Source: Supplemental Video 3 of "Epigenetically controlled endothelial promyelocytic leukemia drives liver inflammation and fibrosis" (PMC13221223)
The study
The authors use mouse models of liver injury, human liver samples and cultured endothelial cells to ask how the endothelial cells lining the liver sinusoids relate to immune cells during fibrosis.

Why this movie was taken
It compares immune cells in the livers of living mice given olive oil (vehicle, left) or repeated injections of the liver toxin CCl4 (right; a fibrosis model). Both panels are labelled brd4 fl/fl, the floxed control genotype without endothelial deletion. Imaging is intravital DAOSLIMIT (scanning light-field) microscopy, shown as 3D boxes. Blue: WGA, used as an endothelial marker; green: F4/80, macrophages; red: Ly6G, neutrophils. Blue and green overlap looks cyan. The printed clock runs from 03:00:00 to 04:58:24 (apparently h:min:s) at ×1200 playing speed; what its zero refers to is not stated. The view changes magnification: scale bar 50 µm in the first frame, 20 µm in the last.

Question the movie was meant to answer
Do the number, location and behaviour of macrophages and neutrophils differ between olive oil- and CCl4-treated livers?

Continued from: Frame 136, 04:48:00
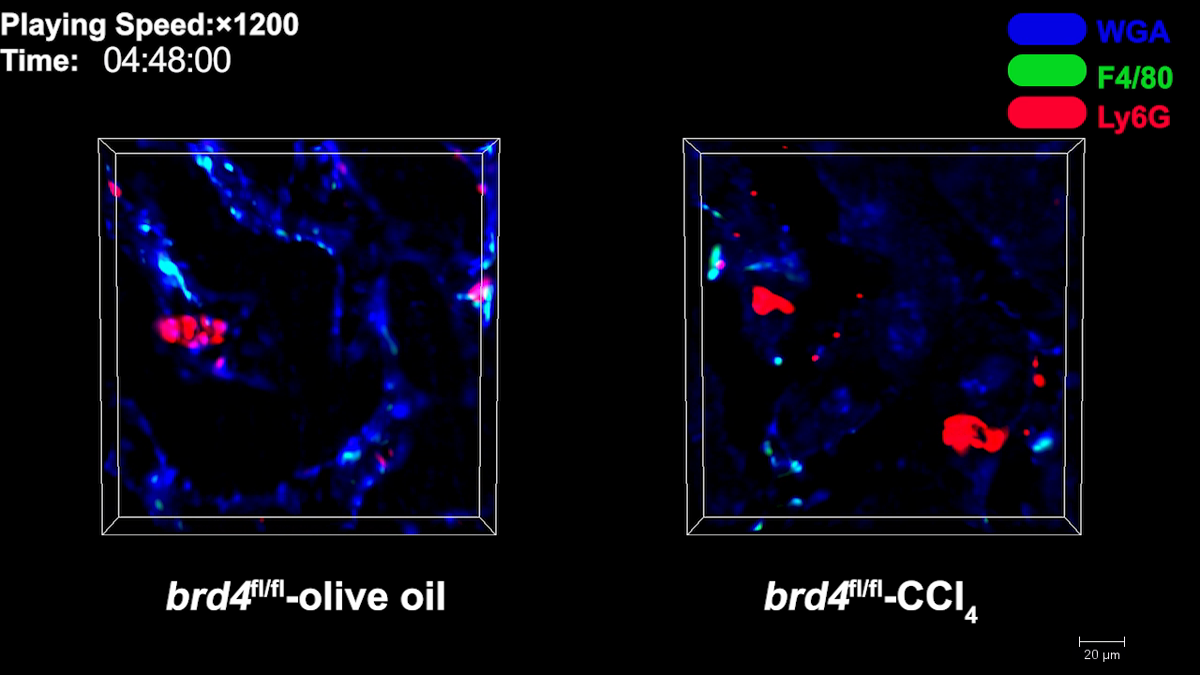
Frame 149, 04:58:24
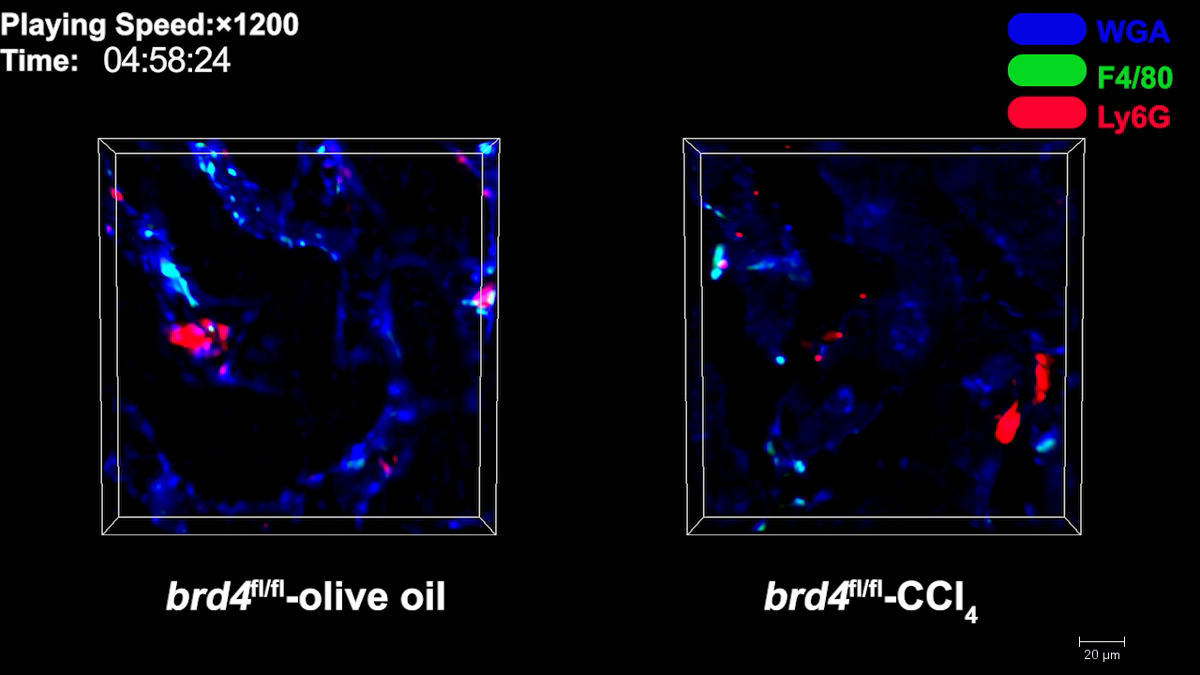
In the CCl4 liver, the neutrophil beside the edge macrophage ends its long stay. It rounds up by 04:51, puts a small piece ahead by 04:53:36, empties toward it by 04:55, then becomes a dim strand about 30 µm from its start, probably sinking out of the imaged depth. It fades along the same line of stationary Ly6G specks where neutrophils left at 03:37 and 04:08, so this spot and exit look like a preferred path, used by successive cells or by one that returns. The macrophage stays put, and its Ly6G spot, present since the first frame, is unchanged by the departure.

The migrating neutrophil collapses its loop into a compact teardrop, drawing in its rear. From 04:55 a thin strand points toward Ly6G pieces that grow into a column beyond, skirting the F4/80 macrophage. The column lies about 10 µm from where the rounded body sat before 04:09, so the cell is probably going round the same small circuit again, though a second neutrophil entering is possible. The macrophage was therefore probably not its destination.

In the vehicle liver, the cluster reshapes in place and stops growing, so sustained recruitment looks unlikely. Across these fields, CCl4 neutrophils crawl while most vehicle ones stay arrested; macrophages are sessile in both. One shrinking field each cannot settle numbers.

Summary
Sinusoids are narrow capillaries in which resident macrophages stay anchored while neutrophils arrest, crawl or pass through. In the vehicle liver, macrophages lined a connected WGA network and the few cell-sized neutrophils stayed beside vessels. One Ly6G body grew to cell size at the upper margin by about 03:38, before it was cropped. One cluster condensed, then enlarged around 04:41–04:49 and stopped growing.

In the CCl4 liver, the WGA network was fainter and macrophages also stayed fixed, but neutrophils stretched, gathered and probed within the first minutes. One kept a rounded body and a long extension until about 04:09, then probably emptied into that extension, relocating about 50 µm by 04:16. It repeated this cycle of reaching forward and then emptying until 04:58, at roughly 2–4 µm/min, but it looped back over ground it had already held. Beside an edge macrophage, neutrophils came and went repeatedly, three of the departures ending at the same line of Ly6G specks. This slow, stepwise movement fits crawling rather than carriage by flow. Actin-driven protrusion and rear contraction probably power it, and injured endothelium may supply the cues, but neither was imaged.

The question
Partly. Neutrophil behaviour differs most clearly: most vehicle neutrophils stay arrested, whereas several CCl4 neutrophils crawl and reshape (03:42:24, 03:51:12, 04:00:48, 04:58:24). Macrophages are sessile in both livers, so their motility shows no evident difference. Location differs at 03:00:00, with F4/80 spread along the vehicle network but mostly peripheral in the CCl4 field; this could reflect which part of the lobule was imaged. In that first frame Ly6G signal covers about twice as much of the CCl4 field, with more cell-sized bodies, but F4/80 area is similar in both (about 2.5–3%), so this field does not itself show more macrophages. One field per condition, a shrinking view and limited depth cannot establish numbers. With control genotypes only, the movie cannot test endothelial Brd4.

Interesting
1. The migrating CCl4 neutrophil probably doubled back. By 04:25:36 it lay about 15 µm from the site it left at 04:09, and by 04:41:36 its front reached the place it held at 04:17; the Ly6G column at 04:58:24 again lies about 10 µm from the starting site. This suggests local searching rather than directed travel. Confidence is moderate for the loop and low for the column, which a second neutrophil could form. Sparse photolabelling and 3D tracking would test it.

2. Neutrophils held a thin extension for many minutes before the bulk followed. Narrow or remodelled sinusoids may impose this stepwise gait. Confidence is moderate for the gait, low for the cause. Filling the lumen with dextran, imaging collagen, and inhibiting myosin or blocking integrins would help.

3. Neutrophils occupied the same place beside the edge macrophage at 03:00–03:14, 03:28–03:37, 03:49–04:08 and 04:07–04:58. At about 04:07 one was leaving while new signal appeared, so at least two cells probably used it. A local adhesive or chemokine niche, or simply the shape of the sinusoid, could explain this. Confidence is moderate for reuse, low for the cause. The Ly6G spot on that macrophage is present from the first frame, so it did not come from the later visitors; captured antibody or older engulfed material would fit. Genetically labelled neutrophils, isotype antibody and a lysosomal marker would separate these.

